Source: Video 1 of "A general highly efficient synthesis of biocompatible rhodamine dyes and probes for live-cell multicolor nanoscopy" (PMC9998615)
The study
The authors make a series of 4-carboxyrhodamine dyes of different colours, couple them to small molecules that bind particular cell structures, and test these probes in living cells and tissues.

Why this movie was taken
It is one of several four-colour time-lapse tests. Living human fibroblasts carry four probes at once: 4-700SiR-TPP (mitochondria, 100 nM), 4-642CP-PepA (lysosomes, 30 nM), 4-DAllR-CTX (microtubules, 30 nM) and 4-505R-Hoechst (DNA in the nucleus, 1000 nM). No other treatment is mentioned. Five panels, left to right: merge, then each probe alone in greyscale, in the order just given. In the merge, mitochondria appear blue, lysosomes orange, microtubules grey and nuclei purple. Acquired on an Abberior STED Facility Line microscope with two detection channels recorded at a time; the text does not say whether this movie is confocal or STED. 200 frames, about 3 s apart; the printed clock (min:s) runs from 00:00 to 09:57. Scale bar 10 µm.

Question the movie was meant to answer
When the four structures are recorded together in living cells, how does each behave over time, and how does each probe's signal behave?

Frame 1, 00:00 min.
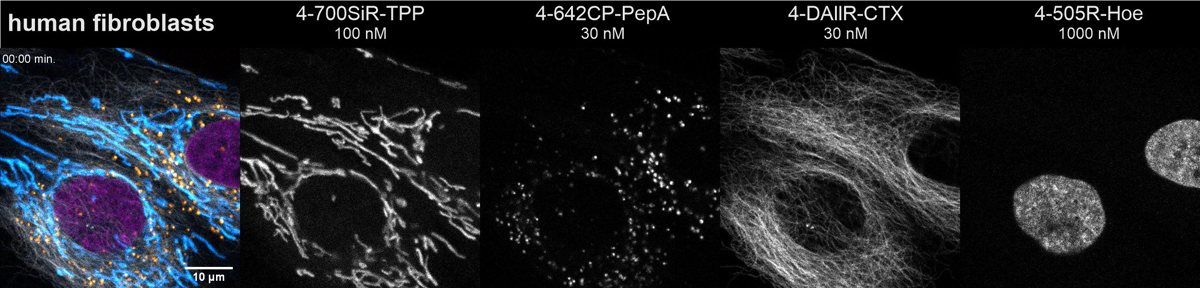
These are living interphase fibroblasts whose microtubules serve as tracks for kinesin and dynein, which carry lysosomes and position mitochondria around the nucleus. Each probe reads a different property. TPP is a lipophilic cation drawn into mitochondria by their membrane potential, pepstatin A binds cathepsin D in lysosomes, cabazitaxel (CTX) binds β-tubulin in the microtubule lattice, and Hoechst sits in the minor groove of AT-rich DNA. The movie asks how these structures move together over ten minutes and whether each signal lasts. Two ligands are not neutral: taxanes stabilise microtubules and pepstatin inhibits cathepsin D, so the probes could alter what they report.

At the start the cells look healthy. Mitochondria are mostly long tubules, lying along the cell axis and curving around the nucleus, and their strong TPP signal suggests they are polarised. Lysosomes are separate puncta scattered through the cytoplasm, densest between the two nuclei. Microtubules form a fine network that skirts the nucleus, with thinner filaments crossing over or under it and no gross taxane-type bundling. Two bright tubulin spots over the nuclear area are probably the centrioles, whose stable microtubules could bind taxane well. Both nuclei are smooth-edged, with finely textured, uncondensed chromatin, so neither cell is in mitosis.

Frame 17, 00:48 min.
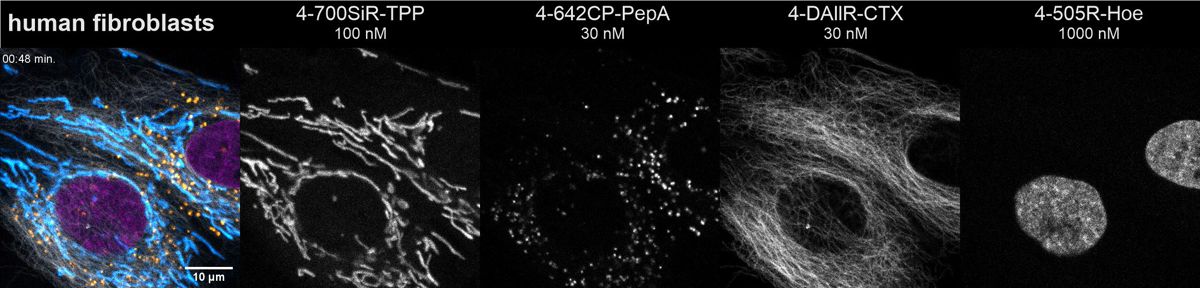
Lysosomes are the most mobile organelles over this first 48 seconds, while the scaffold they travel on stays put. In the strip of cytoplasm between the two nuclei, several PepA puncta change neighbours, and a small group ends up strung in a short row along the cell axis. That would fit short motor-driven runs along microtubules, though single runs are hard to follow at this spacing. The dense cluster beside the second nucleus persists, so movement is mostly local shuffling.

Mitochondria bend and shift slightly but keep their tubular form and places, with no clear fission or fusion, probably held by tethers and the surrounding cytoskeleton. The microtubule array keeps its layout. The paired tubulin spots change spacing and look almost like one by 00:48, compatible with centrioles jostling or tilting, or with a small focus change. None of the four probes fades noticeably, and TPP retention argues against early depolarisation.

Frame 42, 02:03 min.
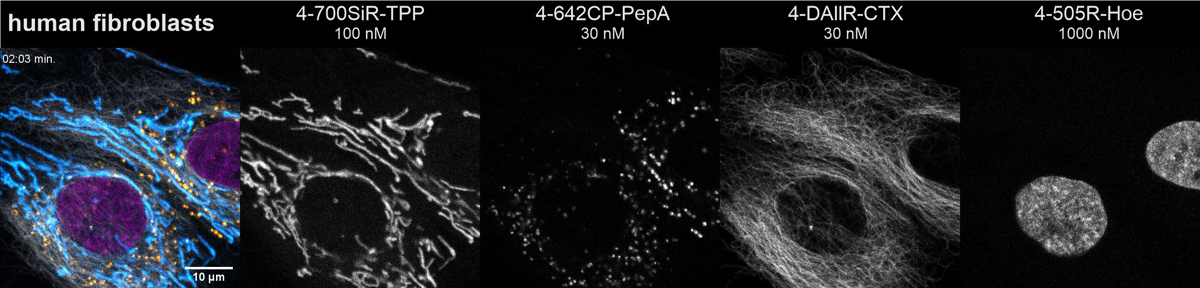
One lysosome now makes a clear directed run, in two bursts rather than at a steady pace. A PepA punctum beside a short, isolated mitochondrion jumps about 2 µm within 3 s of 00:48, pauses until about 01:06, then covers some 4 µm by 01:18 at up to 0.6 µm/s. It rests until a small shift at 02:00. Fast bursts along one line, split by pauses, suggest a motor engaging and releasing a microtubule rather than diffusion. Polarity is unclear, so it could be kinesin or dynein. Most other lysosomes still only jostle, so the taxane probe has not abolished transport.

Mitochondria change in two places. Near the run, the curved end of a tubule becomes a short, separate piece at about 01:18–01:21 and stays apart, keeping its TPP signal. This could be Drp1-driven fission, though a neck leaving focus would look similar. In the thin periphery below the crowded strip, a straight isolated mitochondrion folds: its tip bends from about 01:12 and swings back into a sharp V by 01:24, then stays bent as a thinner limb. A motor pulling the tip onto another track could do this.

The microtubule layout and nuclei barely change. The CTX signal has declined by about 8% since 00:00 and PepA by about 6%, probably mostly from bleaching; TPP and Hoechst are nearly steady.

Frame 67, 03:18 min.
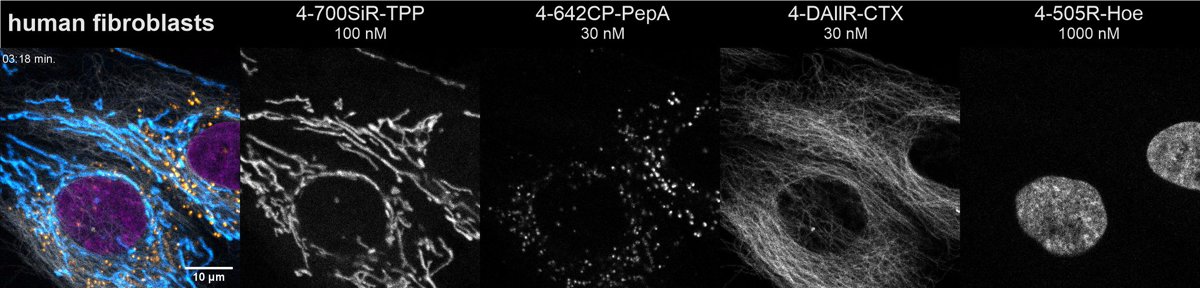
Lysosomes keep alternating between pauses and short moves, while the mitochondria change shape more than place. A PepA punctum lying over or under the first nucleus sits still until about 02:27, appears about 2 µm away by 02:42, and then rests. If it is the same lysosome, that fits brief motor engagement on the thin microtubules crossing there, followed by detachment or tethering. Between the nuclei, puncta continue to rearrange without the cluster dispersing.

In the bundle above the first nucleus, one mitochondrion's hooked end opens out and neighbouring tubules shift along the cell axis, probably pulled by motors or relaxing from bending. The short piece noted earlier remains separate and TPP-positive, which modestly favours true fission over a neck out of focus.

The paired tubulin spots repeatedly separate and come together, so their spacing fluctuates rather than trending; centrioles remain the likeliest reading. The microtubule layout and interphase chromatin are unchanged, and PepA shows no clear further dimming.

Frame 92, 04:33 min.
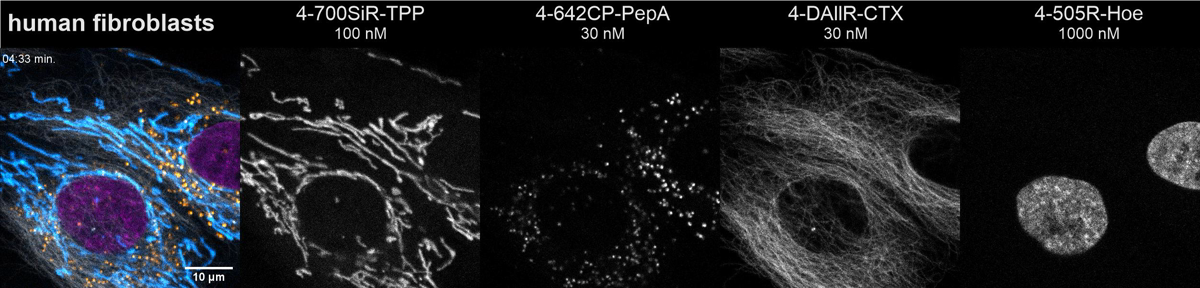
Mitochondria make the clearest changes over these 75 seconds. The short piece that separated earlier moves back toward the bundle above the first nucleus: its thin tip reaches a tubule there at about 03:36, and from about 03:48 the whole piece lies against it as a side branch and stays. That could be fusion, but touching without membrane merger would look the same. Nearby, a hooked tubule shoots out a thin straight tip at 03:30, which shortens from about 03:42 and curls into a hook by 04:33. Motor pulling followed by release could do this. TPP signal stays strong in all of them.

A lysosome also makes a longer run. A faint PepA punctum starts within 1 µm of the paired tubulin spots and travels about 4.6 µm almost straight toward the nuclear edge by 03:51, roughly 0.14 µm/s. If the spots are the centrosome and the microtubules here radiate from it, this is outward, kinesin-like travel. Another lysosome sits on one tubule of the bundle throughout the interval. Such persistence favours a mitochondrion–lysosome contact, though overlap at this resolution cannot prove tethering.

The tubulin spots change orientation as well as spacing, compatible with centrioles tilting. The microtubule layout and chromatin are unchanged, but the CTX signal keeps fading, now about 15% below the start.

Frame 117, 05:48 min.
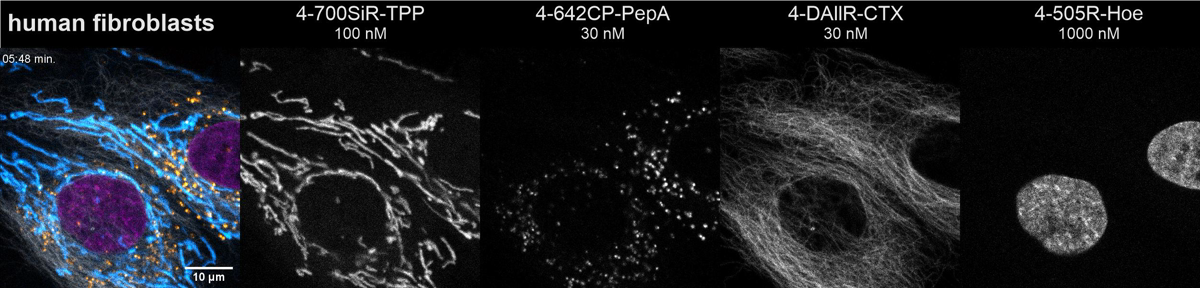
Transport and mitochondrial remodelling continue at the same modest pace, with no sign of stress building. Next to the second nucleus, a mitochondrial tubule gradually bows away from a thicker clump of mitochondria, leaving an open arch by about 05:36 that remains at 05:48. Motor pulling between anchored points could bend it this way, although a segment moving into focus would look similar. A rounder TPP-positive body between the nuclei persists throughout, so it may be a compact mitochondrion or a tubule seen end-on; its retained signal argues against depolarisation.

Lysosomes along the sparse strip between the two mitochondrial bundles fall into a loose row by about 05:12 and then keep shifting, which suggests shared microtubule tracks. The crowded cluster rearranges but stays by the second nucleus, while a PepA punctum over or under that nucleus barely moves.

The paired tubulin spots lose about a fifth of their brightness between 04:33 and 05:48, whereas the array as a whole loses only about 3%, so centriole tilt or focus probably adds to the general fading. The array keeps its layout, but its CTX signal is now about 17% below the start. Chromatin is unchanged.

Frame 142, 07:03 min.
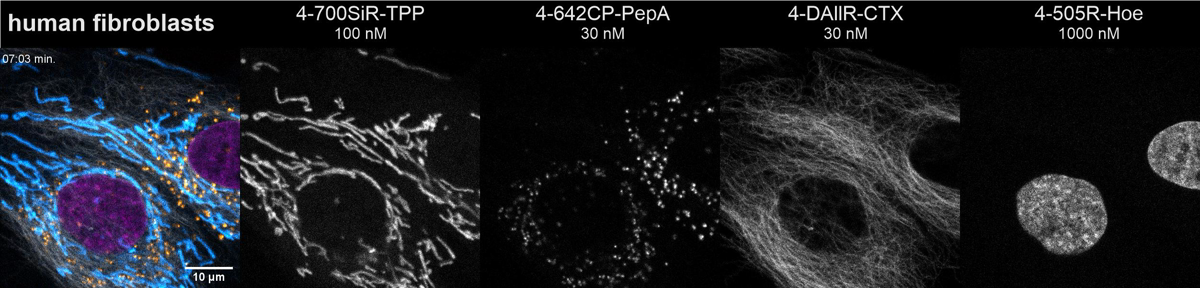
Mitochondria again change most, and one probably divides. The peripheral mitochondrion that folded earlier thins at its bend, and from about 06:27 a clear gap separates its two limbs, which remain apart at 07:03. The gap opens where the tubule was sharply bent, in flat cytoplasm, and both pieces stay visible. Fission therefore fits better than a neck tilting out of focus, although no marker for Drp1 is present. Both pieces keep their TPP signal, so division is not accompanied by visible loss of potential.

Above the first nucleus, a tubule redirects its growing end. The thin tip that pointed toward the nucleus at 05:48 shortens from 05:51, while a new thin tip extends along the cell axis by 05:57, reaching toward the next mitochondrion. This looks like motor-driven tubulation switching tracks. In the same bundle, a short separate mitochondrion has compacted into a small round body by about 05:57 and stays so, still TPP-positive.

Lysosomes continue local rearrangement without any clear long run, and the crowd beside the second nucleus persists. The tubulin spots brighten briefly between about 05:57 and 06:09 and then dim again, which fits tilt or focus on top of the steady CTX fading, now about 21% below the start. The microtubule layout and interphase chromatin hold.

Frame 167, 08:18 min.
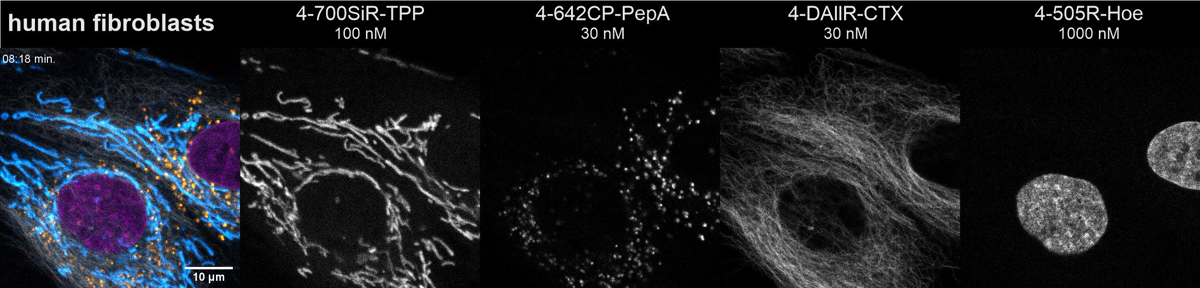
A mitochondrial tubule above the first nucleus curls up and a lysosome makes a directed run beside the second. The tubule still ends in a narrow hook at about 07:27, but by 07:42 its tip has risen to touch the tubule above, making a rounded loop that it mostly keeps to 08:18. Such a switch within about 15 s, followed by a long rest, fits intermittent motor pulling or pushing by neighbouring filaments, although rotation of the bend through the focal plane could contribute. The loop keeps its TPP signal, so it shows none of the swelling or signal loss expected of a depolarising mitochondrion.

Along the border of the second nucleus, a PepA punctum leaves the crowd at about 07:33 and travels about 4 µm almost straight by 07:54, roughly 0.2 µm/s, then parks for the rest of the interval. That stop-and-go pattern fits motor-driven transport ending in detachment or tethering. Other lysosomes only regroup locally.

The two limbs of the divided peripheral mitochondrion and the small round body in the bundle remain separate and TPP-positive, which makes a transient loss of focus less likely for both. The brightest PepA puncta are dimmer than at the start. CTX has fallen by nearly a quarter, but the array layout, paired tubulin spots and interphase chromatin persist.

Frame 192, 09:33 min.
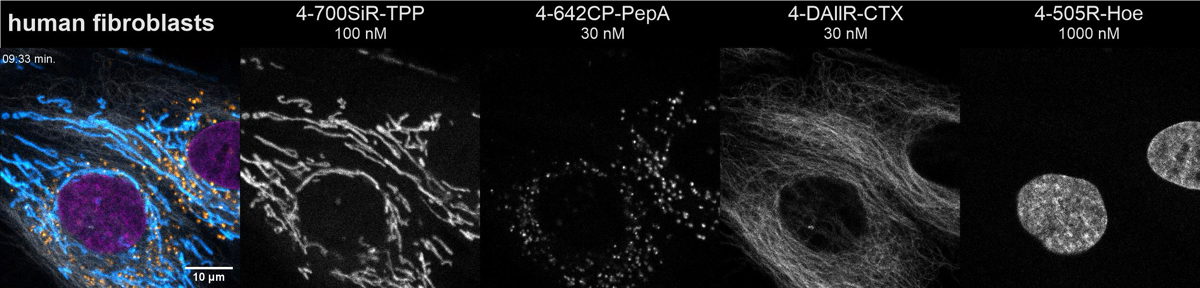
Mitochondrial tubules lengthen and one thins until it parts. In the sparse strip between the cells, a short TPP-positive spur of about 1.5 µm at 08:54 grows into a thin arching tubule about 8 µm long by 09:33. It extends and shortens several times on the way, as expected if motors pull a membrane tube along a microtubule and sometimes let go. At 09:30 the tubule just below its base thins, and by 09:33 a gap separates it from the thicker mitochondrion beyond. Fission under tension could explain this, but one frame after the gap opens, loss of focus remains possible.

The looped mitochondrion above the first nucleus unbends. Its rounded end narrows to a small hook by about 08:54, and it lies nearly straight along its neighbours by about 09:21 to 09:33. Having curled in the last interval, the segment changes shape reversibly, which favours intermittent motor forces or filament pushing, although the curled part could also have tilted out of focus. TPP signal stays strong throughout.

Lysosomes mostly shuffle locally, with no clear long run, and the brightest PepA puncta keep dimming. CTX continues its slow decline, now about 27% below the start, yet the microtubule layout, paired tubulin spots and interphase chromatin persist, with no visible bundling or condensation.

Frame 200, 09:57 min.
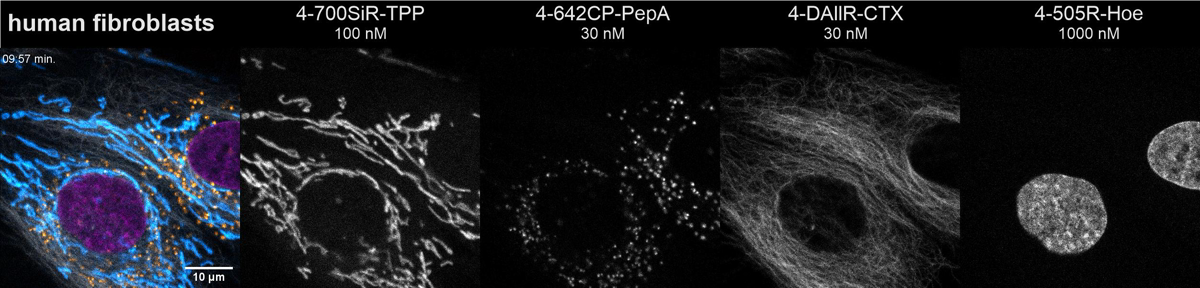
In these last 24 seconds the cells stay in the same steady state. Lysosomes make only short local shifts, and the mitochondrial network keeps its layout and strong TPP signal. The gap that opened between the cells remains, while the long thin tubule beside it shortens to about 6 µm, so it is still extending and retracting. Above the first nucleus, the tubule that had straightened shows a small hook again by 09:45. The small round body in that bundle is unchanged and still TPP-positive minutes after it compacted, so it is a lasting compact mitochondrion rather than a passing tip. The paired tubulin spots again shift in spacing, as tilting centrioles would.

Over ten minutes, then, organelles move, reshape and probably divide on a microtubule array whose overall layout holds, around quiet interphase nuclei. The probes last unequally. TPP loses about 5% and Hoechst nearly nothing, PepA about 10% overall and 20% in its brightest puncta, and CTX about 28%. CTX falls steadily across the whole array without loss of its layout, so bleaching is the likeliest cause, though release of the probe would look alike. Filaments crossing the first nucleus fade by nearly half, so some have also left focus or been lost. Subtler effects remain possible: without unlabelled controls or resolved microtubule ends, the movie cannot exclude taxane-damped microtubule turnover, and PepA binding does not show whether cathepsin D remains active.

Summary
In these interphase fibroblasts, a microtubule array with a lasting overall layout serves as track and scaffold for organelles that move around quiet nuclei. Lysosomes were the most mobile. Most jostled (median net shift about 0.4 µm in 75 s), but a few made directed runs of 4–7 µm: one in fast bursts from 00:48 to 01:18, one away from the paired tubulin spots from 03:18 to 03:51, and one beside the second nucleus from 07:33 to 07:54. A crowd of lysosomes stayed beside that nucleus throughout. Mitochondria mainly reshaped in place, with probable division. A curved end separated at about 01:18–01:21 and came back against the bundle at 03:36–03:48, possibly fusing. A peripheral mitochondrion folded by 01:24, and its limbs parted at about 06:27 and stayed apart. A thin tubule grew to about 8 µm by 09:33, when the mitochondrion below it parted. Motors pulling on membrane probably drove much of this, although tilt through focus could contribute. TPP signal stayed strong, with no visible depolarisation. Chromatin texture barely changed, without bundling of microtubules, condensation or entry into mitosis.

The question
The movie answers this largely for behaviour and partly for the probes. The four structures are clearly distinguishable and behave differently: lysosomes travel, mitochondria remodel and probably divide, while microtubule bundles and nuclei keep their places (compare 00:00 with 09:57). Fine microtubule patterns do shift within that layout. The signals last unequally. From first to last frame, mean displayed signal above background falls by about 5% for TPP, 10% for PepA (20% in its brightest puncta) and 28% for CTX, and hardly at all for Hoechst. CTX falls steadily from the start, and only that panel falls so far, so a shared display change is unlikely. Bleaching is the likeliest cause. In the paper's other movies, the same taxane probe loses about 18% over 200 frames in endothelial cells, while a taxane on another dye loses only about 6% in fibroblasts, under different dose and imaging settings. All structures can still be followed at the end. One field without unlabelled cells cannot show that the probes leave physiology unchanged, especially microtubule turnover under taxane or cathepsin D activity under pepstatin. Strong TPP signal suggests sustained potential but was not tested with an uncoupler.

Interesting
The peripheral mitochondrion folds by 01:24 and parts near its bend about five minutes later, and both pieces keep TPP signal to the end. Bending or tension may favour division there. I am fairly sure the pieces separate, less of the cause. Drp1 and ER imaging in fast z-stacks, with Drp1 inhibition, would test this. Lysosomes are known to be recruited to division sites (PMC8429648); at the earlier separation one passes the new end only briefly, so this movie cannot decide their role.

Paired tubulin spots over the first nucleus change spacing and orientation throughout. They are probably centrioles; cabazitaxel probes of the same 4-carboxyrhodamine type resolve centrioles in living cells (PMC7983176). Confidence is moderate to high. If so, the lysosome that starts beside them at 03:18 runs outward, as kinesin cargo would. Centrin-GFP imaged in 3D, with end-tracking of microtubules, would test both.

PepA puncta beside the second nucleus are about twice as bright as those around the first, at 00:00, 05:48 and 08:18 alike. The two cells may differ in cathepsin D content, lysosome maturity or probe uptake, but focal depth could mimic this. Confidence in the cause is low. Z-stacks followed by cathepsin D and LAMP1 staining of the same cells would help.

